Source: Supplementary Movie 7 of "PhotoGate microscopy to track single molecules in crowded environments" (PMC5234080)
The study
The authors develop a microscopy method in which a region of a living cell is photobleached and a focused "gate" laser beam is then swept repeatedly around its edge to control how many fluorescent molecules enter. They compare it with imaging without a gate.

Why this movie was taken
It is the comparison without active gating. A COS7 cell (monkey fibroblast line) expresses the receptor EGFR fused to the fluorescent protein mNeonGreen, densely covering the membrane. A 17 µm diameter area was photobleached with forty outward laser spirals, 200 ms each, then imaged by TIRF (5 W/cm2). An iris narrowed the TIRF beam, so a dark surround need not mean absence of molecules. Brightness reports unbleached mNeonGreen-EGFR. Single grey-scale panel, 10 frames per second; printed clock 0.0 to 12.9 s. Scale bar 4 µm; window 16.7 x 16.7 µm. Whether 0.0 s is exactly the end of bleaching is not stated.

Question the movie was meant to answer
Without a gate beam, how does fluorescence in the bleached area behave over time, and can individual molecules be distinguished at any point?

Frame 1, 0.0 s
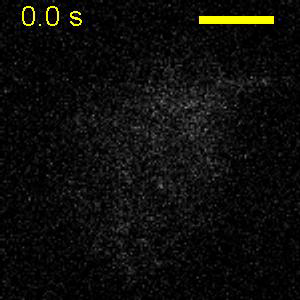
The system is the basal plasma membrane of a COS7 fibroblast, densely populated by EGFR, a receptor tyrosine kinase that crosses the bilayer once. EGFR drifts laterally as monomers and small assemblies, and ligand binding favours the dimers that signal. In other cells it typically diffuses at a few tenths of a µm² per second or slower, with some receptors confined or immobile. Bleaching destroys mNeonGreen fluorescence but should leave most receptors in place, so dark and bright EGFR can go on exchanging. With no gate at the edge, the experiment asks how freely unbleached receptors refill the area, and whether they are ever sparse enough to be seen singly.

The membrane now appears heavily depleted of fluorescent EGFR, though no pre-bleach frame is available for comparison. A faint, patchy haze remains, strongest to one side of the centre. It probably includes receptors that escaped bleaching, perhaps with mNeonGreen returning from reversible dark states or EGFR in vesicles near the membrane. The narrowed TIRF beam also shapes this haze, so the dark surround does not show that receptors are absent there. In the close-up, specks merge with camera noise, so none can be confidently called a single EGFR.

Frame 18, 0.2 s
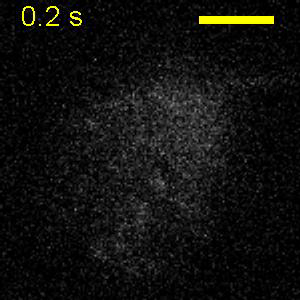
Fluorescent EGFR signal rises across the depleted membrane within 0.2 s, by roughly half near the centre, too fast and too far inside for lateral refilling. At a few tenths of a µm² per second, a receptor would wander only about half a micrometre in this time. The bleached circle is slightly wider than the window, so nearly everything in view lies inside it, and the centre is about 8 µm from the unbleached supply. The haze also brightens where it already was rather than advancing inward from a rim. A local source fits better, such as mNeonGreen returning from reversible dark states on receptors already there. The signal climbs in two successive steps, so one incompletely lit first frame would not explain it, although slowly rising excitation could.

A patch just below the centre, faintly present before, now stands out in the same place. At about half a micrometre across it looks broader than one receptor's image, and is possibly clustered EGFR or a vesicle close to the membrane. Elsewhere the grain still cannot be resolved into individual molecules.

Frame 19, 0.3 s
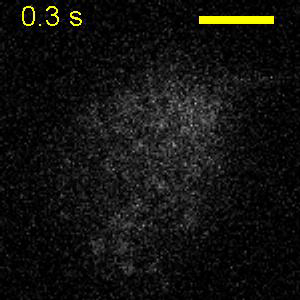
Fluorescent EGFR goes on rising over this 0.1 s, by about a tenth, with the haze keeping its shape and no brighter rim entering from the sides. The step is smaller than each of the two before it near the centre, but it continues the same climb. A source spread through the membrane, such as mNeonGreen leaving dark states, would give this; so would slowly increasing excitation. One interval is too short to decide.

The patch just below the centre is still in place but fainter and less distinct. Because it recurs at the same spot in each frame so far, it is probably real rather than noise, and the receptors there may be clustered or slow, although free EGFR would move only about a third of a micrometre in this time.

A few faint spots above it are now close to the size of a single molecule's blurred image, but they have no clear counterparts in the previous frame. The sharpest specks are narrower than that blur allows, so they are mostly camera noise. Single EGFR remains unproven.

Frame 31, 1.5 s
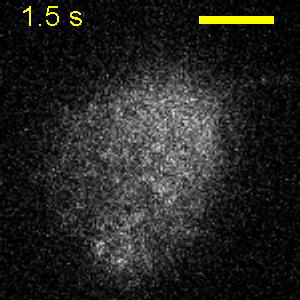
Fluorescent EGFR builds up across the depleted membrane, about threefold between 0.3 and 1.5 s in a fairly steady climb. A one-off lag in illumination cannot explain so continuous a rise, though a slow drift in excitation could contribute.

The middle brightens along with the rest, and no front moves inward. At typical EGFR mobility, receptors would diffuse only about 1 µm in this time, too little to reach the centre from beyond the bleached edge. Recovery of mNeonGreen from reversible dark states is therefore the likelier main source, perhaps with vesicular EGFR entering the evanescent field. In bacteria, mNeonGreen is known to switch between bright and dark states under blue light alone (PMC6031688), so the imaging beam itself might help. Lateral refilling near the edge may be hidden by the narrowed beam.

A patch about 2 µm across near the lower margin persists and brightens, possibly clustered EGFR or closely apposed membrane. Compact spots near the centre at 0.5 s are lost by 0.7 s, and the thickening haze now makes single receptors harder to isolate.

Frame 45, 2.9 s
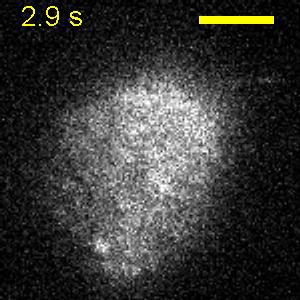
Fluorescent EGFR keeps accumulating across the whole depleted membrane, with no sign of a plateau by 2.9 s. The gain is largest where signal was already strongest, above and beside the centre, and no front enters from the margins. By now a freely diffusing receptor would typically have wandered only 1.5 to 2 µm, so the central rise still points to a local source, probably mNeonGreen leaving reversible dark states, perhaps with some EGFR-bearing vesicles. Rising excitation would also brighten the existing pattern, and this movie cannot exclude it.

The patch below the centre and a compact spot at the lower margin recur in almost the same places despite flickering. Both are wider than a single molecule's image and outlast the drift expected of free EGFR, so they are probably clusters, endosomes or coated pits. A faint spot in the dim surround also recurs, but might be several receptors. Within the dense haze, overlapping receptors remain unresolvable.

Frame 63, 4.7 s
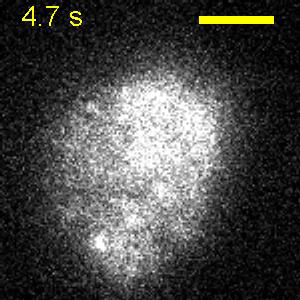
Fluorescent EGFR goes on accumulating across the depleted membrane from 2.9 to 4.7 s, mostly in the already brighter region above and beside the centre, where the signal now nears display saturation. By now a typical free receptor would have wandered only about 2 to 2.5 µm from its position at 0.0 s, and no front advances from the margins. Local mNeonGreen recovery, perhaps with intracellular EGFR nearing the membrane, therefore still explains the interior better than lateral refilling, though rising excitation remains possible.

The compact spot at the lower margin brightens while shifting only a few tenths of a micrometre, against the roughly 1 µm expected of a free receptor in this time. Its persistence and breadth strengthen the case for an anchored cluster, coated pit or endosome. Neighbouring patches come and go, so they could be density fluctuations. From about 4 s a second, weaker spot becomes distinct on the dim flank and holds its place through 4.7 s, perhaps a small EGFR cluster or a vesicle reaching the evanescent field. Within the haze overlapping receptors still cannot be told apart.

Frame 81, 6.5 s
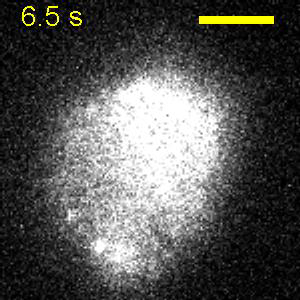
Fluorescent EGFR keeps accumulating but now more slowly: the dim flank, which is not clipped by the display, gains only about a quarter, against more than half over the previous 1.8 s. By 6.5 s the region above and beside the centre is largely saturated on the display, so its real gain may be larger than it looks. Free receptors would now typically have travelled 2 to 3 µm since 0.0 s, and no inward front is visible, so mNeonGreen recovery in place, running down a limited dark pool, remains the likelier main source. One caution on my earlier distances: they assumed the bleached circle was centred in the window, and an offset would bring unbleached receptors closer to one side.

The compact spot at the lower margin shifts only about 0.3 µm and persists throughout, further favouring an anchored cluster, coated pit or endosome. About 1 µm from it, a second patch becomes distinct around 5.3 s and recurs, changing shape, possibly EGFR gathering or a vesicle nearing the membrane. The patch below the centre merges into the spreading haze. The small spot on the dim flank stays within about 0.2 µm, so it too is probably anchored, but its molecule count is unknown. Elsewhere, overlap makes single receptors even less separable.

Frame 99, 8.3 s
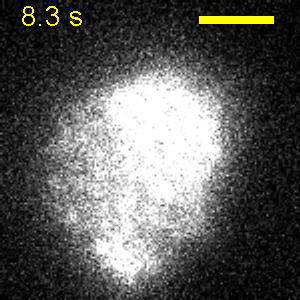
Fluorescent EGFR keeps accumulating through 8.3 s, ever more slowly. The saturated region widens by about half in area, though the display hides any gain inside it, and the dim flank brightens by 10 to 25% without an inward front. The interior rise therefore still fits mNeonGreen recovering in place, with rising excitation not excluded.

Near the lower margin, the compact spot holds its position while the patch beside it brightens and spreads outward, until the two form one zone roughly 2.5 µm long. Independent clusters blurring together as local EGFR density rises would explain this without fusion, and saturation exaggerates the spread. If the bleached circle is centred, this zone lies about 2 µm from its edge, within the 2.5 to 3 µm a free receptor would typically have travelled, so lateral entry may now contribute here.

The patch below the centre shows again from about 6.6 s as an oblique lobe of the saturated region, near its earlier place, which would suit slow or anchored EGFR. The small flank spot persists in place throughout, although single frames make it seem to flicker, which further favours an anchored structure. Single receptors remain unresolvable.

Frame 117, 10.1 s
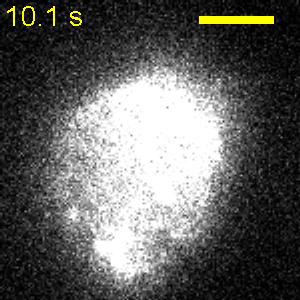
Fluorescent EGFR continues to accumulate slowly. The saturated region spreads modestly into the upper flank, and the lower flank also brightens, by about a tenth. Both parts of the dim flank rising together is what shared mNeonGreen recovery would give, but also what stronger excitation would give, so the pattern does not separate them. There is still no inward front, and free receptors would typically have travelled only about 3 µm since 0.0 s, so recovery of mNeonGreen in place still fits the interior better than lateral entry.

On that flank, the small spot remains detectable throughout the interval and is most prominent from about 9.5 s, staying within roughly 0.2 µm where a free receptor would wander about 1 µm. At over half a micrometre wide, it is more likely anchored EGFR in a cluster, coated pit or endosome than one molecule.

The lower-margin zone brightens and spreads inward, toward the denser haze, perhaps as EGFR gathers or a vesicle nears the membrane, or simply as the receptors around it regain fluorescence and their signal reaches display saturation. Overlapping receptors elsewhere remain inseparable.

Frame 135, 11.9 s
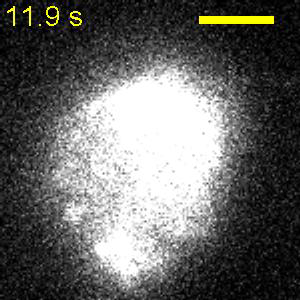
Fluorescent EGFR is still accumulating, but the gains are now small. The upper part of the saturated region fills in, while the flanks, most of which the display does not clip, rise only about 0 to 10% in 1.8 s, against more than 50% over an equal time around 4 s. The slowing is therefore probably real, although a plateau inside the saturated region cannot be seen. A rise that slows fits a limited pool of dark mNeonGreen recovering in place. Receptors diffusing in from a distant edge should instead reach the interior late and at a growing rate, so lateral entry probably adds little there, though it may near the edges. Free receptors would typically have travelled 3 to 3.5 µm since 0.0 s.

The flank spot persists, wandering no more than about 0.3 µm, where free EGFR would wander over 1 µm. That strengthens the case for an anchored cluster, pit or endosome. Its frame-to-frame flicker could be noise or mNeonGreen blinking.

The lower-margin zone keeps its inward extension, near display saturation, while its outline wavers from frame to frame, so the changing outline says little about how its EGFR moves. Single receptors remain unresolvable.

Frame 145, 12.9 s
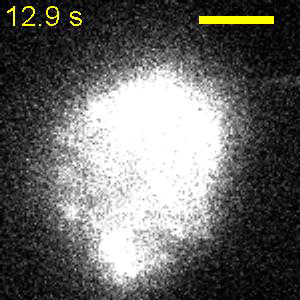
Fluorescent EGFR ends the movie as a dense, continuous haze. Whether the membrane has really escaped depletion cannot be judged, because no unbleached membrane is shown for comparison and the display is saturated. Gains over this last second are slight, mostly a few per cent or less on the flanks.

The time course now says more about the source than the missing inward front, since diffusion need not form a sharp front and the narrowed beam hides much of the bleached edge. The signal climbed soonest and fastest in the first seconds and then slowed. Receptors diffusing from an edge about 8 µm away should reach the centre late: even at 0.5 µm² per second, a simple estimate gives almost none by 3 s and only about 6% of the outside density by 13 s. mNeonGreen recovery in place therefore best fits the central rise, with rising excitation not excluded; lateral entry may still add receptors near the edge.

The flank spot stays within about 0.2 µm, still favouring anchored EGFR. The lower-margin zone becomes rounder by 12.4 s as its outward lobe weakens, perhaps through rearrangement or vertical movement of clustered receptors or vesicles.

Without a gate, no frame examined resolves a convincing single EGFR: signal is first too weak against noise, then too crowded.

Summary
EGFR is a single-pass receptor that diffuses in the plasma membrane and meets other receptors there. Bleaching removes mNeonGreen fluorescence but should leave most receptors in place, so bright and dark EGFR can still exchange. At 0.0 s, the basal membrane of this COS7 cell shows only a faint haze of fluorescent EGFR. The signal climbs at once and without a pause, about threefold on most of the membrane between 0.3 and 1.5 s, including at the centre. If the bleached circle is centred, lateral diffusion is too slow to explain that rise, so mNeonGreen probably recovers from reversible dark states, perhaps with vesicular EGFR entering the evanescent field. By 4.7 s, the region above and beside the centre nears display saturation, and by 10.1 s it is largely saturated. The flanks, mostly unclipped, slow from about 5 s and gain little after 10 s, as a limited dark pool would. Unbleached receptors may also enter near the edge. Meanwhile, a spot at the lower margin and another on one flank, distinct from about 4 s to the end, outlast the wandering expected of free EGFR, so they are probably clusters, coated pits or endosomes.

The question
Without a gate, fluorescent EGFR returns within seconds and becomes a dense, continuous signal. Compare 0.0, 1.5, 4.7 and 10.1 s. I could not confidently distinguish single molecules at any point: specks are lost in noise at 0.0 s and receptors overlap increasingly from 1.5 s. Spots that could be followed for at least four frames in the first 6 s were few, and the longest-lived stayed in place and were too broad for one molecule. In the study's gated movie (Supplementary Movie 2), taken at higher excitation, many moving single spots could be followed in the same time. The movie answers the question on fluorescence return clearly and on single molecules largely, though weak excitation and a clipped display limit it, and no stepwise bleaching was seen. It does not establish the source of recovery or its level relative to unbleached membrane.

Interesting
First, the central signal rises fastest early and then slows, the opposite of late arrival by diffusion. In the study's eGFP-EGFR cell bleached over the same area (Supplementary Movie 6), the middle was still only about 15% as bright as its surroundings at 13 s, and in the gated mNeonGreen cell the interior also brightened within seconds although its edge was being bleached. Some mNeonGreen-EGFR therefore probably regains fluorescence in place; blue light alone switches mNeonGreen between bright and dark states (PMC6031688). An excitation or focus change could contribute. Bleaching fixed cells and monitoring laser power would test this: fixation stops diffusion and trafficking but should leave photophysical recovery.

Second, EGFR persists in a lower-margin patch that grows between 4.7 and 10.1 s, then becomes rounder by 12.9 s. It could be a receptor cluster, endocytic site or moving endosome. Its persistence is fairly certain, its identity is not, and part of the growth is saturation. Co-imaging clathrin and an endosome marker, with unsaturated intensities, would separate these.

Third, a faint linear streak about 3 µm long in the dim surround recurs along one line, seen early, near 3 s, near 9 s and at the end. EGFR might mark a membrane fold or thin protrusion; I am fairly confident of the line, not of its identity. A membrane dye under wider illumination would test it.

